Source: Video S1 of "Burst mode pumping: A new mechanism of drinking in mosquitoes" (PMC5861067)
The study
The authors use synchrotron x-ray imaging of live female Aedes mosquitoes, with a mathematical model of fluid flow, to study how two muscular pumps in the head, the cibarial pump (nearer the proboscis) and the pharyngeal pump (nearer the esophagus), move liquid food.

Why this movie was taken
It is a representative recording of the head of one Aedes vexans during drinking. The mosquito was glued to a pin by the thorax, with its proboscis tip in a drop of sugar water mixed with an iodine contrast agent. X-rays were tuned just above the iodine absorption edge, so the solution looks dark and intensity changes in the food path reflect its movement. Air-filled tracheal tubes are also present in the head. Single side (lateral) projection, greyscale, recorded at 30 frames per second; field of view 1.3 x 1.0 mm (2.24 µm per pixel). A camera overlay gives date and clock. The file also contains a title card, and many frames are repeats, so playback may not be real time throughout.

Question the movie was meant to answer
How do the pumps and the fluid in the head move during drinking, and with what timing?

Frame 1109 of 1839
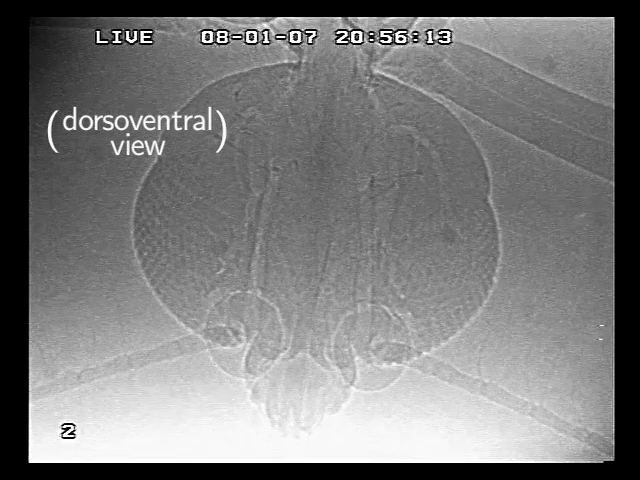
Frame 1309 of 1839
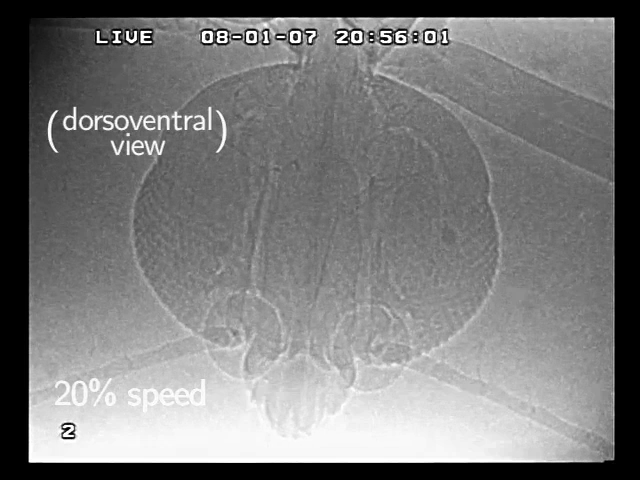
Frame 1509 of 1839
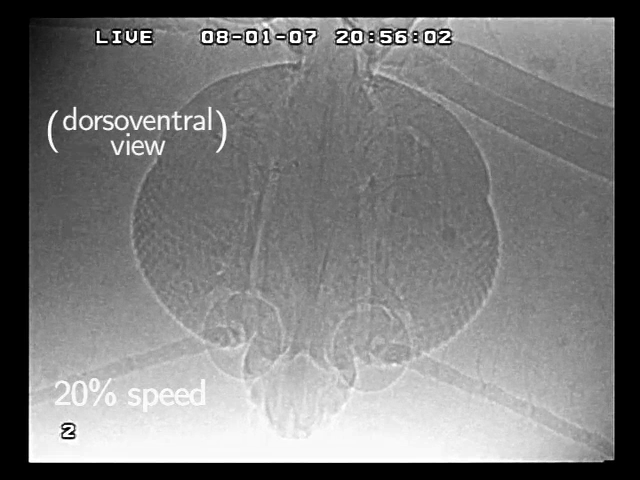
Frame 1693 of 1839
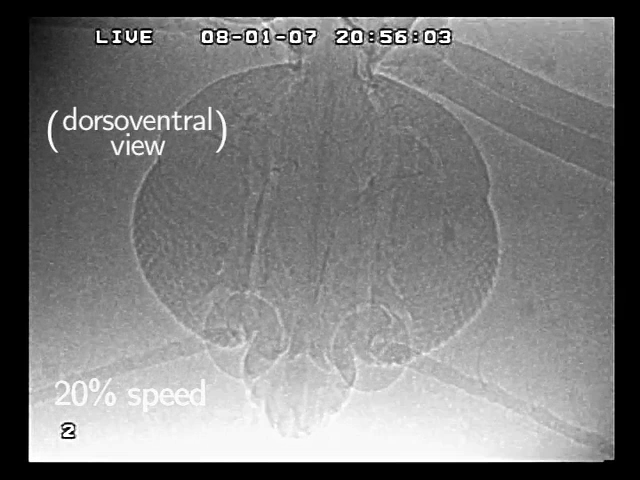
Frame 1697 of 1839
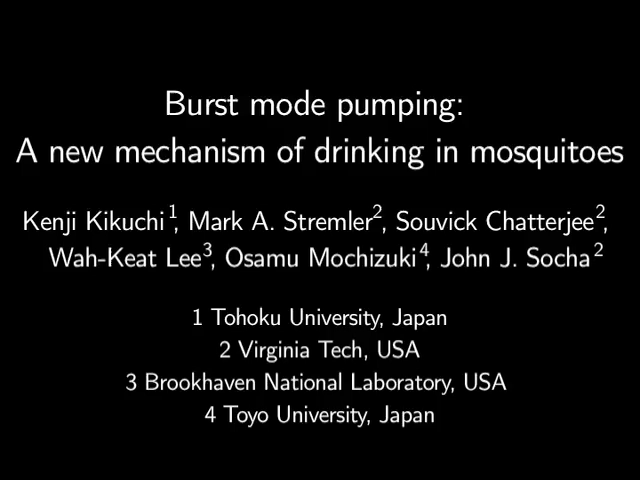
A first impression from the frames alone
Slow build-up and quick release inside the head, about every 6 s, independent of the pump strokes. Seen: in the slowed replay the arch fills out while the bright spot behind the antennal base dims and stretches and a paired light-dark streak beside it strengthens (compare 1287 with 1333 and 1378). This builds over several strokes, then reverses in about 0.2 s. At full speed it recurs near 1, 7 and 13 s, while the head outline moves only a micrometre or two. Established: mosquito hearts periodically reverse flow direction, insects have antennal accessory hearts, and thin-walled airways can deform when hemolymph pressure changes. Inference: a slow haemolymph pressure or ventilation cycle may be squeezing and releasing head airways during drinking. A slight head roll remains the main alternative.

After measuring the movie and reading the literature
Mosquito head airways shift every six seconds while drinking
In one drinking mosquito, air tubes on both sides of the head shifted by about 2-3 micrometres for roughly a second and returned, four times about 6 seconds apart, while the head capsule stayed nearly still and the drinking pumps kept a much faster rhythm.

What is untested comes first. The movement described here was seen in one recording of one mosquito, four times out of four, and nothing recorded shows its cause: no heart, abdomen or pressure was filmed. Other animals' clips were too short or too unsteady to test it; one 9.5 s clip showed no clear event.

A mosquito drinking sugar water works its pumps more than twice a second. Beneath that rhythm, arch-shaped air tubes at the back of the head on both sides move forward and towards the midline, while bright tubes behind the antennae move backward. After about a second they return. The episodes fall at about 1, 7, 13 and 19 s, with intervals of 5.9, 5.9 and 6.2 s. The first reader saw three; the fourth came from a longer copy of the same recording. The left-hand spot, which was not used to choose the episodes, gives the same four times and no others. The slow-build, quick-release shape holds clearly for two of the four.

The obvious worry is head movement, and the head does shift by about a micrometre. With that removed, the arches still move 0.8-1.0 pixel on each axis (2-3 um overall), left and right in step (r 0.82-0.90), with almost nothing in windows between episodes. The mirror-image sideways shift argues against roll. It is weaker against pitch, because the tubes run obliquely. Pitch should, however, make eye facets at different depths slide past one another, and four facet patches changed no more than in sham windows (ratios 0.98-1.10, against 3.7 and 4.5 at arch and spot). Some measurements do not fit neatly: a dark internal hook on the right moved 0.27 pixel, a simple shift explains under half of the local change, and tube narrowing appears in some tubes and not others. So motion inside the head is strongly favoured; squeezing of airways is not shown.

The best guess at cause is a haemolymph cycle tied to heartbeat reversal. In non-feeding Anopheles, a forward-plus-backward heart cycle averages about 6.3 s. Against it, the episodes are shorter than either heart phase. A head muscle, pulsatile organ or respiratory pumping would fit as well.

The source paper notes tracheae moving with pump strokes and assumes constant head haemolymph pressure; none of its five figures, or the supplement text and tomography page examined, reports or plots a 6 s cycle. Heart reversal coupled to ventilation is known in other insects. What remains new is its possible appearance in the head of one drinking mosquito.

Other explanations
1. Small head rotation seen as depth parallax (0.1). For: arches and spots move oppositely fore-aft, as pitch would give; arches and spots are obliquely oriented, so part of the mirrored sideways shift could be an aperture effect; the right hook also moves (-0.27 px); the slow-replay episode coincides with a 0.6 px head shift. Against: a fore-aft-only shift fits worse (R2 0.21 v 0.34 and 0.27 v 0.43 at the arches; anisotropy only 1.4-1.7), facets show no parallax, and the 6-7.4 s episode follows, rather than accompanies, a head shift. A roll would move equal-depth pairs the same way sideways.
2. Head muscle or pulsatile organ pulling on brain and tracheae (0.25). For: brief, bilateral, step-like. Against: none visible; not separable here.
3. Active respiratory pumping of tracheal air (0.15). For: some dimming and narrowing. Against: inconsistent between sides.
4. Slow modulation of drinking or a small burst stroke (0.05). Against: mid-region SD 0.0054 in v 0.0057 out; no dark filling. A weak test: cibarial mean was slightly lower in episodes (1.364 v 1.371), and spectral peaks in the short slow segments were noisy (3.0 v 3.4 Hz).
5. Splice or codec artefact (0.01). Against: in two encodings, local to tubes.
6. X-ray stress as a trigger cannot be excluded.

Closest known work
Nearest opened: PMC2944847 (passages): Anopheles gambiae heart reversal, cycle about 6.3 s, with ventral abdominal contractions during anterograde periods. Same: mosquito, similar period. Differs: abdomen and heart only, not feeding, no head airways.
PMC11418177 (opened, passages): hawkmoth ventilation; describes periodic heartbeat reversal in different insect orders and cites Wasserthal 1999 on the blowfly heart, cephalic pulsatile organ and tracheal ventilation (that paper not opened).
PMC5861067 (source, opened): tracheae move with pump strokes only.
PMC5007674 (abstract only): air-sac compression in bell crickets by x-ray.
PMC6465363 (abstract only): regional haemolymph pressure in a beetle.
Left as new: a roughly 6 s displacement of head tracheae in one drinking mosquito. The search covered titles and abstracts of open PMC papers only.

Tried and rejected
Whole-frame component analysis mixed head shifts with the internal mode. One rigid 2-D fit explained 59% of motion energy in the slow episode, so much of the raw motion there IS head movement. Sequence 3 side view seemed to show a slow arch shift, but an eye-facet control moved as much; rejected. Sequence 6: no clear event in 9.5 s. Data after about 22 s dropped because head and antennae move strongly. Mirror-image sideways motion was first taken as proof against any rotation; the aperture check showed it argues against roll but is weaker against pitch, so facet parallax was tested separately. Neck-tube motion, tube narrowing and the midline rod were dropped as evidence. The first reader's left-right criterion was also reversed for pairs at equal depth.

